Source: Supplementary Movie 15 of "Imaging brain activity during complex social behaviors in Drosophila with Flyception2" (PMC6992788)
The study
The authors built a system that follows a freely walking fly's head with moving mirrors and images its brain through a window in the head, and used it on male flies with females.

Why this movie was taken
It records GABAergic mAL neurons in a male placed with a virgin female, before any copulation. The male carries R25E04-Gal4, UAS-GCaMP6s and UAS-myr-tdTomato. Panels, left to right: arena view (blue dot male, red dot female); fly view of the male's head, with three bright reflective beads on the window; tdTomato (calcium-independent reference); GCaMP6s (brighter when calcium rises); tdTomato with the GCaMP6s/tdTomato ratio in rainbow pseudocolour over the segmented neurons. Head views are rotated so the male faces down. A red slashed-o marks frames excluded from quantification for image quality. Fluorescence was recorded at 50 Hz; playback speed is not known and no clock or scale bar is visible. Arena 44 × 40 mm. The full caption was not available; panel details follow the sister movies and Fig. 3.

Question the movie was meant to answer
What does the calcium signal in the mAL neurons do, if anything, as the two flies move and interact?

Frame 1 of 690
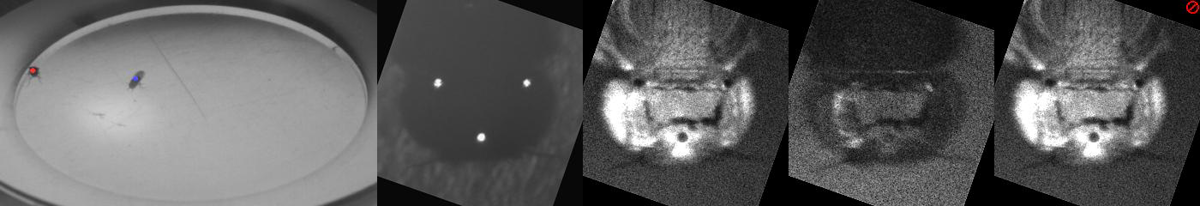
The male's mAL neurons, the GABAergic cells recorded here, are a fruitless-expressing group that is larger in males than in females. In other work, pheromone-sensing cells on the male's forelegs reach them through ascending neurons when he taps another fly. The same pathway excites P1 neurons, which promote courtship, while mAL inhibits P1, so contact delivers both drive and brake and helps set how strongly he courts. This experiment asks whether mAL calcium follows the male's encounters with a virgin female as he walks freely. GCaMP6s reports calcium, slowly enough to blur individual spikes, and membrane tdTomato tracks changes from movement or focus.

At present the male stands in the open arena while the female is several body lengths away at the wall, so he cannot be tasting her; sight or smell of her remains possible. GCaMP6s is dim through the brain window, whereas tdTomato is strong, especially along the sides of the head. That broad brightness probably includes tissue other than mAL, and the dark round spots are bead shadows. The frame is excluded and carries no ratio overlay, so the dim GCaMP6s cannot be taken as a resting level. Behaviourally this is a pre-contact state; mAL activity is still unknown.

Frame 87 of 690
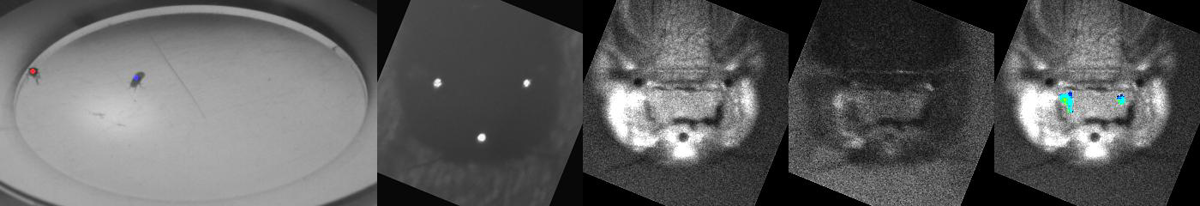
The mAL neurons appear to be near a pre-contact baseline: with the male and female both staying put, far apart, no clear calcium rise develops. From frame 3 nearly all recordings are usable, and the ratio appears over two small patches, one on each side of the brain. This bilateral pair fits a population present in both hemispheres, and the patches are probably dense mAL arbors, though the view cannot identify the compartment.

The ratio stays mostly in the low to middle part of the pseudocolour range, assuming the usual rainbow order. Brief higher pixels and the changing patch outlines mostly come and go, so they more likely reflect noisy segmentation than neurites changing or calcium spreading. GCaMP6s over the smaller patch creeps up by a few percent while the other patch holds steady, which is too little to call a response. Without contact, the foreleg pheromone pathway should have little female-derived input to pass to mAL. Seeing the female at a distance, if he does, is not clearly driving these cells yet, but silence cannot be inferred from this ratio.

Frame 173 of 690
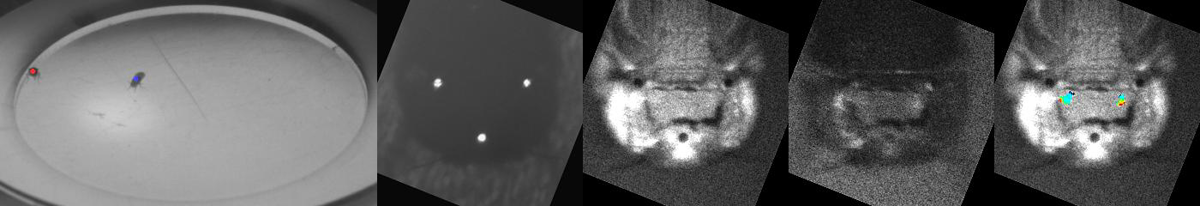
One group of mAL arbors gradually becomes more active while the male still stands far from the female, who stays at the wall. GCaMP6s over the smaller ratio patch brightens by about a fifth between frames 87 and 173. The other patch and the brain tissue between them hold nearly steady, and so does tdTomato. High-ratio pixels appear there from about frame 107 and recur in most usable frames after 130, while the larger patch stays low to middle without a trend.

Very low values on the opposite edge of the small patch show that some of its gradient is weak signal or slight misalignment. That cannot explain the whole change, because the head is still and only GCaMP6s brightens, so a slow local calcium rise is the better reading. A tap cannot cause it at this distance. Sight or smell of the female, or a change in his internal state, are guesses. The one-sidedness is unexplained; the other hemisphere may be inactive, or its active branches may lie out of focus. This is neither a shared response nor clearly one evoked by the female.

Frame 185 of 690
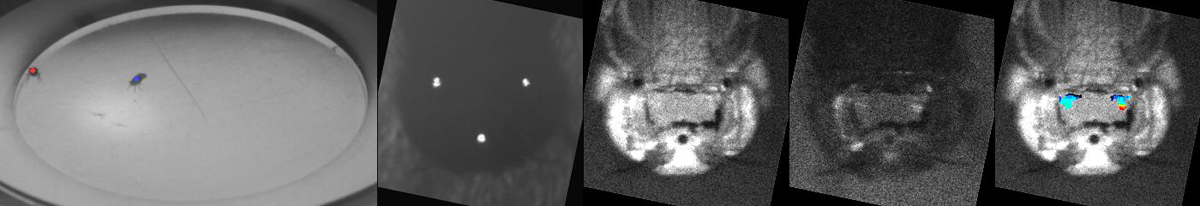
The male begins to pivot on the spot, and his mAL neurons show no added response beyond the one-sided rise already present. The head views, which are kept aligned to his facing direction, hold one rotation through frame 179 and then shift by roughly ten degrees by frame 185, and his body axis in the arena swings slightly to match. He has not closed the distance to the female, who remains at the wall, so her cuticular pheromones still cannot reach his forelegs. Whether the turn is toward her is unclear, and it could be spontaneous.

At frame 185 both ratio patches broaden, but mainly by adding very low values along one edge. GCaMP6s over the raised patch holds its higher level, so head motion or segmentation explains this better than a drop in calcium. The slow local rise began well before the turn, so it could accompany a growing readiness to move, but one such sequence cannot show that. The start of turning itself brings no evident change in mAL.

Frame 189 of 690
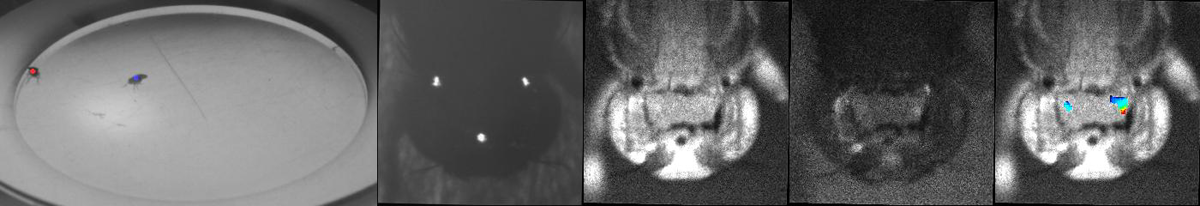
The male is now turning with active stepping, and his mAL neurons show no new calcium response. The head view rotates by roughly ten degrees more, mostly between frames 187 and 188. His body axis in the arena swings closer to the line joining him to the female. This makes an orienting turn toward her more plausible, perhaps visually guided, although his heading is hard to confirm and a spontaneous turn is not excluded.

Out-of-focus bright structures appear beside the head in tdTomato, one near the front on one side and one farther back on the other. They are probably legs swinging through the field in opposite phases, as a turning fly steps. She remains far out of reach, so this is not a tap.

One ratio patch shrinks to a small low-ratio remnant while the other keeps its mixed edges. GCaMP6s does not brighten further, and the brain as a whole dims at frame 189, so changing segmentation and motion are likelier than neurons going quiet. Turning and stepping do not evidently add to the one-sided signal already there.

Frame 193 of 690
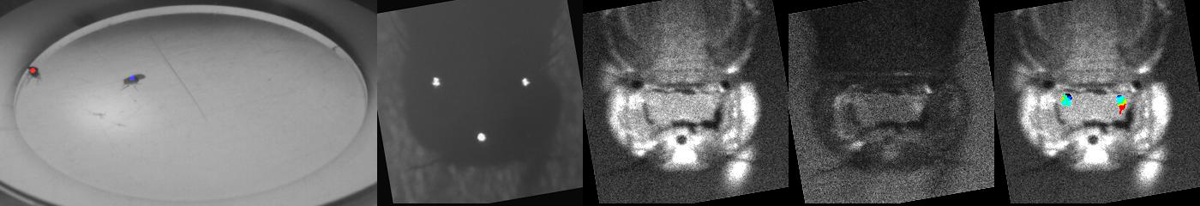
The male has gone from turning on the spot to starting forward, and his mAL neurons show no new response. His head rotates by roughly another ten degrees, fastest early and slowing by frame 193, while his body shifts a small fraction of a body length toward the female. This modestly strengthens the orienting reading, but she has not moved and remains far beyond foreleg reach. The presumed leg beside the rear of the head disappears and another appears ahead of it on the opposite side, consistent with continued stepping rather than tapping.

The ratio patch that had shrunk regains its low-to-middle values, supporting a segmentation loss rather than silenced neurons. In the other patch, high-ratio pixels become more prominent as low ones drop out. They lie against a dark band in tdTomato, so a weak reference signal may sharpen the edge. GCaMP6s there is still about a quarter brighter than when the male first stood alone, however, so part of the high ratio probably carries the earlier local calcium rise into the walk.

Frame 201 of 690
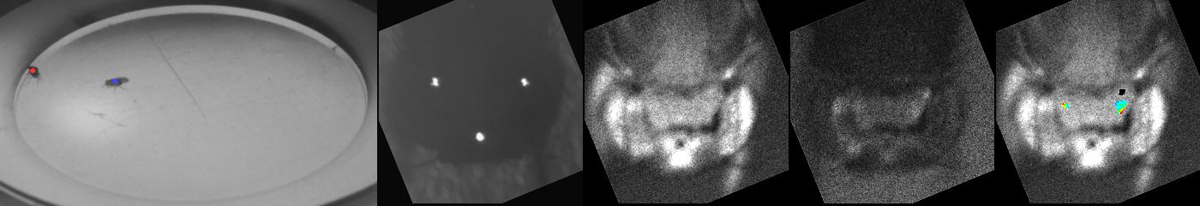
The male is now walking steadily toward the female, and his mAL neurons show no coordinated new response. He advances by most of a body length while she stays at the wall, clearly narrowing the gap, so an approach, perhaps visually guided, looks more likely than a chance turn. His head continues to rotate by about ten degrees, mostly after frame 196, so he is still adjusting his course as he walks. The presumed leg ahead of his head becomes thinner and dimmer, consistent with stepping; she remains out of tapping range.

The high-ratio edge in one mAL patch gives way to mostly low-to-middle values, but both fluorescence views blur at the same time. GCaMP6s there stays above its early level, so blur explains the lost edge better than the end of the local calcium rise. The other patch shows higher pixels around frames 196–197, then nearly vanishes without brightening in GCaMP6s, which points to focus affecting segmentation. Approach alone is not visibly recruiting the second hemisphere.

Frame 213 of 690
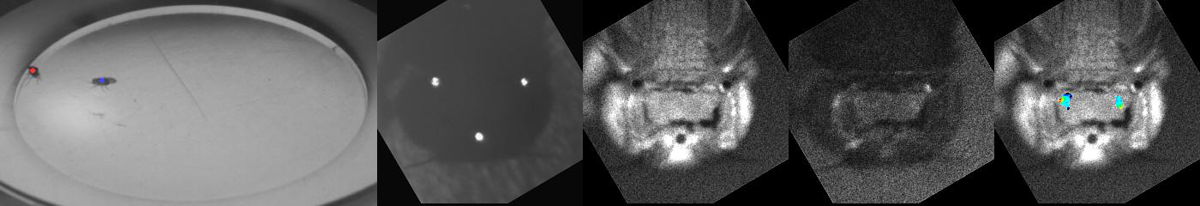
The male finishes the sharp part of his turn and slows his approach to the female, and his mAL neurons still show no shared calcium response. His head rotates by roughly another ten degrees, almost all by frame 205, then holds nearly steady with his body lined up broadly toward her. He covers a little over half a body length, with shorter advances after the turn. Orienting first and then creeping closer fits visually guided approach, but she stays at the wall, still a few body lengths beyond a tap.

A presumed leg flanking the rear of his head brightens and fades repeatedly, consistent with stepping.

Both mAL patches recover their mainly low-to-middle values after frame 201, supporting focus or motion as the cause of the near loss there. High pixels in the raised patch at frames 205 and 211 come in the sharper images and are gone by 213, when GCaMP6s over it also dips. Focus explains most of this flicker, but the one-sided calcium signal may also be starting to ease while he walks.

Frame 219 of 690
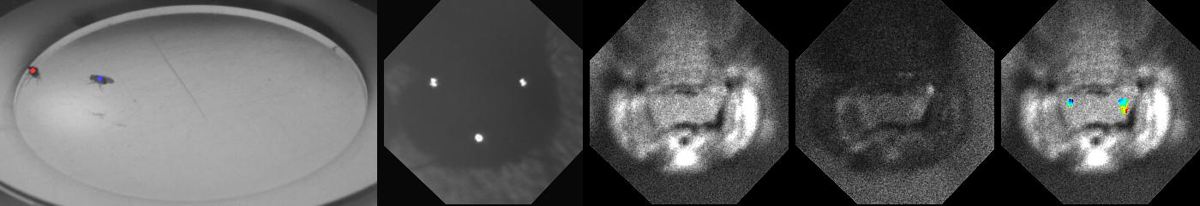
The male turns again, with little forward progress, and his mAL neurons still show no calcium response shared by both hemispheres. His head rotates by roughly another fifteen degrees, slowly at first and mostly after frame 216, and his body axis tilts into closer line with the female. The pause I read at frame 213 as the end of the sharp turn was therefore only a break in it. Turning in bouts fits visual correction of his heading, but she stays at the wall, still beyond tapping range.

Both mAL patches shift toward middle ratios at frame 216. This bilateral change is more interesting than earlier one-sided flicker, but by frame 219 one patch has shrunk to low values. The other shows low values beside a new high-ratio edge against the dark tdTomato band. GCaMP6s over that patch holds steady relative to tdTomato while the views soften during the faster turn, so motion probably shapes the new edge, with some of the earlier one-sided calcium signal still beneath it.

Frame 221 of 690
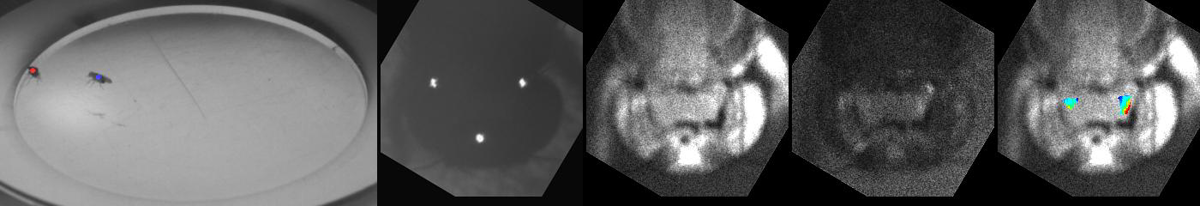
The male makes a quick course correction toward the female, and his mAL neurons show no convincing new calcium response. His head rotates by about another twelve degrees, nearly all between frames 219 and 220, and then largely holds. He gains only a small fraction of a body length, so this continues the turning in bouts. She remains at the wall, out of tapping range.

A bright, bent structure appears in tdTomato beside the rear of his head as he turns. It is probably a leg swinging wide to push the body around, since the arena view shows no clear wing extension.

Both mAL patches enlarge again, so the shrinkage at frame 219 was probably a segmentation loss. One holds low-to-middle values, while the other grades smoothly from very low to high toward the dark tdTomato band. GCaMP6s brightens slightly over that patch, but tdTomato brightens about twice as much, so the head turning into different light, or a slight offset between channels, explains the new gradient better than a fresh calcium rise at one edge.

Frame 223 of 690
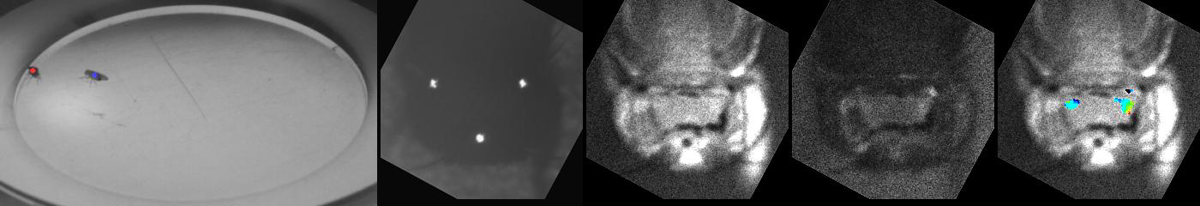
The male eases out of the course correction and resumes walking toward the female, and his mAL neurons show no new calcium response. His head rotates by only a few degrees more, while his body moves forward a small fraction of a body length along a line aimed broadly at her. She stays at the wall, so his forelegs still cannot sample her cuticular pheromones. The bright presumed leg beside the rear of his head has swung out of the tdTomato view, as expected when a turning step ends.

In the mAL patch with the steep gradient, the high-ratio edge shrinks to a small tip as the turn slows, and a detached fragment with very low values appears nearby. The opposite patch stays low to middle. The central brain outline sharpens in GCaMP6s without a patch-specific change. The gradient weakening as rotation slows supports the motion or channel-offset explanation for the edge itself, although the patch as a whole remains brighter in GCaMP6s than when the male first stood alone.

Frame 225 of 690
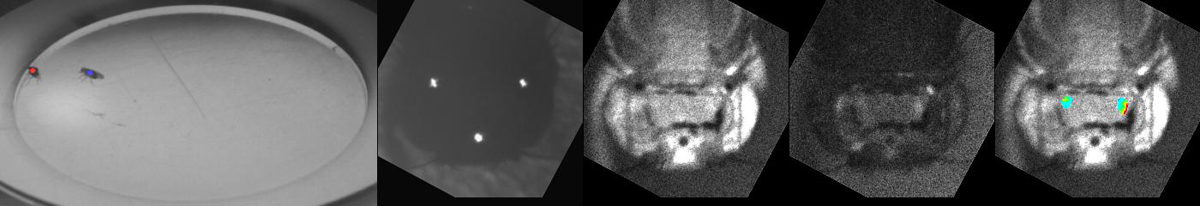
The male keeps walking toward the female on a nearly straight course, and his mAL neurons still show no coordinated calcium response. He gains another small fraction of a body length while his head barely rotates, so the correction seems to have given way to forward walking. She remains at the wall, too far away for him to tap. A bright structure beside the front of his head in tdTomato disappears by frame 224, probably a leg completing a step.

In one mAL patch, the high-ratio tip lengthens at frame 224 into a strip along the dark tdTomato band, and it is still there at 225. Its return without turning weakens my earlier suggestion that rotation produced the gradient. Weak reference signal or a fixed channel offset could draw a strip there, but GCaMP6s over the patch stays above its opening level, so some of it is probably the same one-sided calcium signal, made easier to see as the view sharpens. The opposite patch stays low to middle, and the bilateral population shows no sign of joining it.

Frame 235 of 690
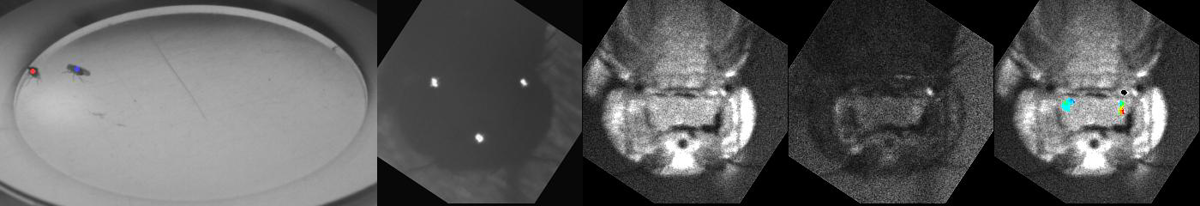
The male closes in on the female and slows as he nears her, while his mAL neurons still show no coordinated calcium response. He advances more than half a body length, fastest early in the interval, and his head rotates only a few degrees. She stays at the wall with a gap of roughly one body length between them, so this is still distance-guided approach, and contact pheromones should not yet be driving the foreleg pathway. A bright structure flares ahead of and beside his head at frame 227 and is gone by 228. It is probably a foreleg in mid-step, since there is nothing within its reach to tap.

The high-ratio strip in one mAL patch shrinks, then vanishes at frame 232 as that patch contracts, and high pixels return at 235 beside an off-scale low fragment. This argues against a purely fixed channel offset; shifting segmentation over a small, dim patch fits the coming and going better. GCaMP6s over the patch changes little, so the modest one-sided signal persists without growing. The opposite patch drifts slightly lower, and a shared rise is not evident.

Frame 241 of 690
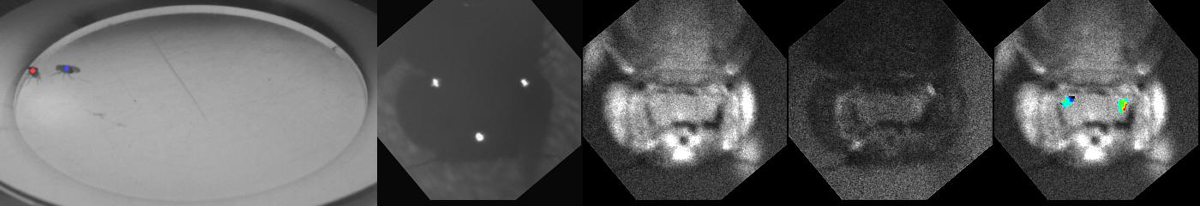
The male continues closing on the female and corrects his heading, but his mAL neurons still show no shared calcium rise. He advances about half a body length while she stays at the wall, leaving less than a body length between them. His head rotates by roughly fifteen degrees, mostly at the end of the interval, and his body comes into closer line with her. An out-of-focus structure appears ahead of and beside his head at frames 240 and 241. It is probably a foreleg in mid-step or reaching forward, since the arena view shows a leg stretched ahead of him but no contact.

The two mAL patches diverge: one gains very low values along an edge, while the other becomes more mid-range but keeps a high-ratio edge. GCaMP6s does not brighten over either, and the views soften at 240, so motion, focus or weak signal explains this better than opposite responses in the hemispheres.

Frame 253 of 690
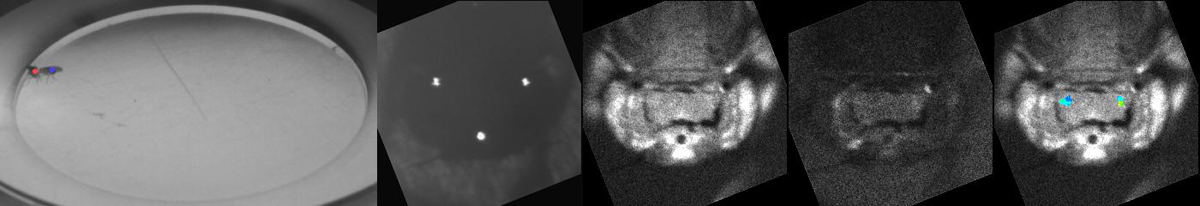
The male reaches the female, and his foreleg pheromone pathway could now receive its first input from her, but his mAL neurons show no shared calcium rise yet. He stretches a foreleg toward her, closes the remaining gap by frame 249 and then stays against or almost against her at the wall, while his head rotates by roughly twenty degrees, adjusting his heading on arrival. Bright structures appear ahead of his head at frames 249 and 251, in both fluorescence channels at 249, and are gone by 253. They are probably his forelegs, and a tap is now plausible, but part of her body entering the view would look similar and no touch is resolved.

One mAL patch stays low, while the other flares to high values at frames 247 and 251 and returns to low-to-middle values by 253. GCaMP6s over it falls rather than brightens across the interval, more than the tissue beside it, so the flares are probably noise and the one-sided signal from before the approach is fading as he arrives. Frame 249 is excluded, and GCaMP6s rises with a lag, so a contact response could still be developing.

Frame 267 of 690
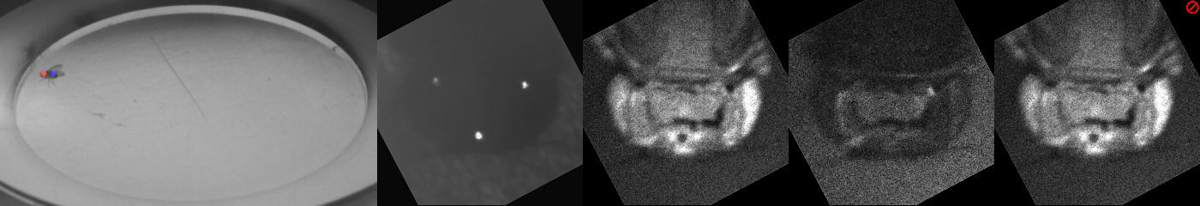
The male has probably started courting: after settling close behind or beside the female, he lifts what looks like one wing from frame 260, still raised at 267, consistent with the extension males use to sing. His head swings roughly ten degrees one way by frame 260, then about twenty degrees back, as expected if he is tracking her at close range. At 267 a dark shape on the wall suggests she has moved off, and her marker may have jumped onto him.

The mAL neurons still show no sustained shared response. One patch moves from low to middle ratios at frame 260, but the other stays low to middle with only scattered higher pixels, and the first has shrunk by 265 without GCaMP6s brightening. Frames 255 and 267 are excluded; at 267 diffuse GCaMP6s-channel brightness extends beyond the brain, so it is not mAL calcium. If he did tap her, any brake through mAL was too weak to see here, and it has not visibly stopped courtship.

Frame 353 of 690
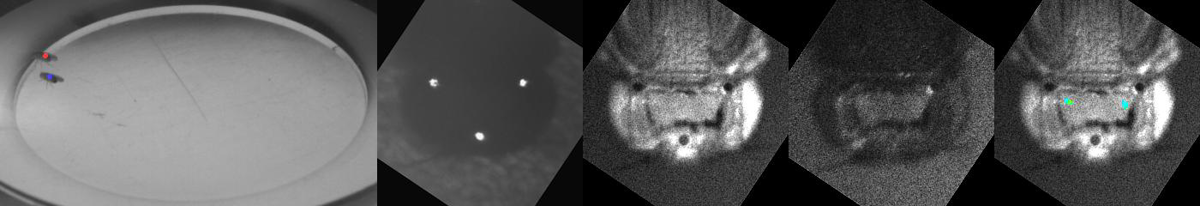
The female's sudden move puts her alongside the male, and he turns with her, probably sings a second time, and then holds still. By frame 269 she is beside him and nearly parallel. His head rotates by roughly thirty degrees by 279 and then holds. He folds the raised wing by 271, then extends the wing on her side again from 289 to 317. Its outline blurs from 293 to 315 while his body stays sharp, as a vibrating wing would, so courtship song is now the likeliest reading, though no sound is recorded. The wing is folded by 319. She then climbs partly onto the wall and he does not follow. Thin structures between them are probably legs, but no tap is resolved.

Most frames from 273 to 349 are excluded from quantification, but usable ones within the bout, at 289–291 and 313–315, show low-to-middle ratios in both mAL patches. GCaMP6s over both stays level to within a few percent throughout, and the earlier one-sided rise remains well below its pre-approach peak. Probable song therefore runs without a visible mAL rise, as expected if the brake on P1 is weak then; a brief transient cannot be ruled out.

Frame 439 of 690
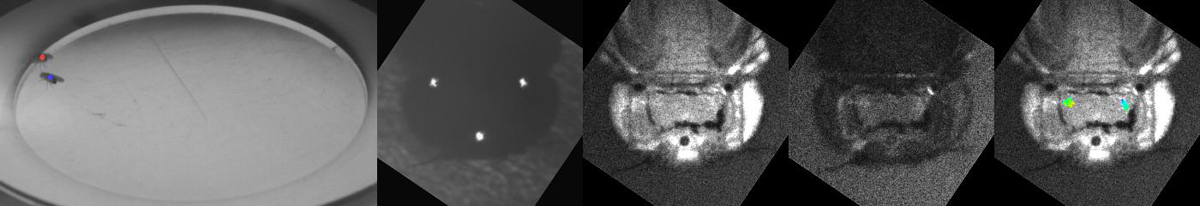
The male stays still beside the female with both wings folded, and his mAL neurons show at most a slight upward drift. His heading and position barely change while she edges a small fraction of a body length along the wall without his following, so any courtship drive is not being expressed as pursuit or song. From about frame 385 a thin leg, probably hers, spans much of the gap toward his head; contact is possible but not resolved.

Most frames from 361 to 387 are excluded. One mAL patch moves from low-to-middle ratios toward the middle and slightly above from about frame 390 on and stays there, while the opposite patch remains mostly low to middle, with a brief high edge against the dark tdTomato band. With his head this steady, turning is a poor explanation for the drift. However, GCaMP6s brightens slightly over both patches, tdTomato brightens nearly as much, and the view sharpens abruptly at about 390, so focus could produce much of it. A weak calcium rise remains possible. Sitting near her without a resolved tap still does not strongly engage the population.

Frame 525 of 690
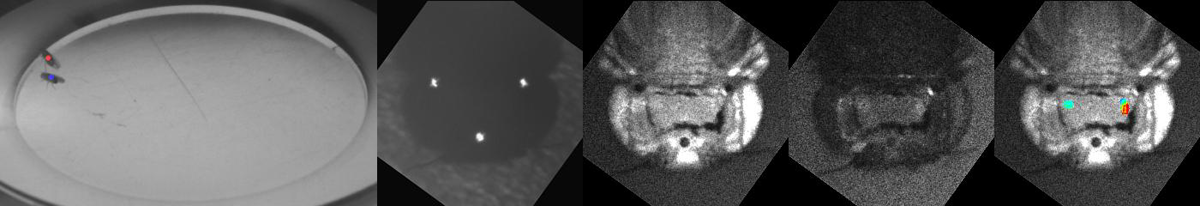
The male still holds his place and heading beside the female, and a local rise in ratio builds in one mAL patch that the other hemisphere does not share. That patch is mostly low to middle into the 480s, turns above-middle in part from about 511, then high over much of its lower portion at 525. The flare at 525 is exceptional, but it sits on a gradual rise: GCaMP6s over the patch gains about 5% between the 470s and 520s while the tissue between the patches stays flat. With his head steady, a small calcium rise is plausible, though the high pixels again border the dark tdTomato band.

The female meanwhile reorients, lying more obliquely by 511 to 525, and from 517 a thin leg, probably hers, reaches to just behind his head. Touch, or the sight of her moving, could therefore be a trigger, but no foreleg tap is resolved. He parts his wings slightly and briefly at 445–455 and 499–505, too little to call song.

The opposite patch keeps its slightly raised ratios until about 500 and then falls back to low-to-middle values, so the two hemispheres change in opposite directions here.

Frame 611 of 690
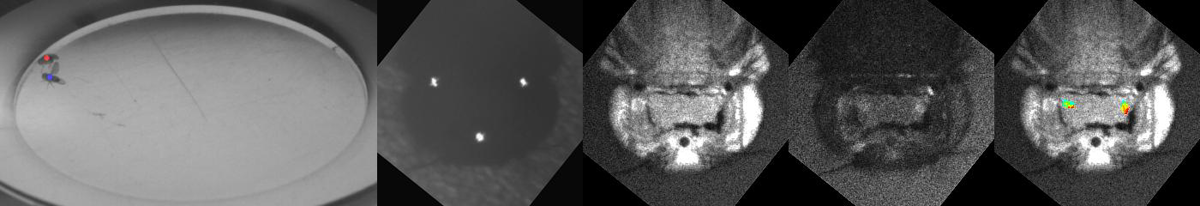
The male resumes courting, and his mAL activity rises in one hemisphere but not clearly in the other. After brief partial wing spreads at 541–557, he extends the wing on the female's side from about frame 561 and holds it near a right angle from 577 to 611. Males extend the wing nearer a female to sing, so this fits a further song bout. A thin leg, probably hers, touches or nearly touches him behind the head until 559; no foreleg tap is resolved. He stays in place with only a few degrees of head rotation.

The ratio in one mAL patch stays above its earlier level through the interval and climbs further once the wing is out, with high pixels in most usable frames. GCaMP6s over it brightens by about 15%, roughly twice as much as in the tissue between the patches or in the opposite patch, while tdTomato gains about 5%. Part of this is therefore a general brightening, but a local calcium rise remains. The opposite patch stays low to middle apart from a flicker of high pixels near 611. If the rise is real, part of the mAL brake on P1 can be active without stopping courtship, but it began before full wing extension, so song is not shown to cause it.

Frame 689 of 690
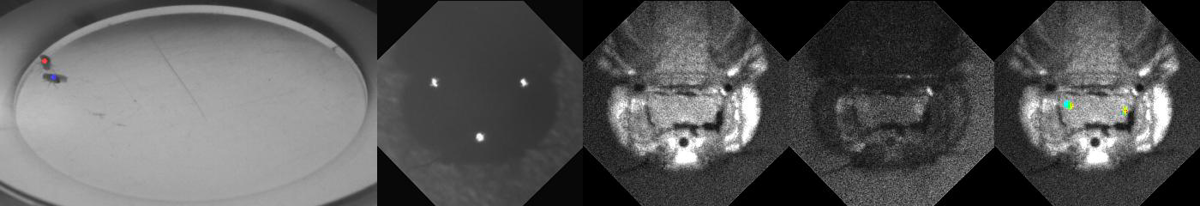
The male ends his probable courtship bout: the raised wing swings back from about frame 619 and is folded by 633. He stays beside the female while his head rotates slowly, by roughly ten degrees or a little more up to 663, and then holds. She reorients to lie more end-on to him by the mid-650s, without leaving and without a resolved tap.

The one-sided mAL elevation outlasts the wing extension. The raised patch keeps high pixels to about frame 645, then settles somewhat above middle through 689. GCaMP6s over it drops at about 648, but the whole brain dims at that moment, and the patch stays as bright relative to its surroundings as before, so this is probably a change in light or head position rather than neurons switching off. Many frames after 642 are excluded. The opposite patch remains low to middle throughout.

Because the signal persists after the wing comes down, and a similar rise appeared while he stood alone, it cannot be tied simply to singing or to being near her. A slow, local mAL change late in the encounter is likely, but these recordings show no clear response shared by both hemispheres to approach, proximity or probable song. Without a confirmed tap, they leave the foreleg pheromone pathway largely untested.

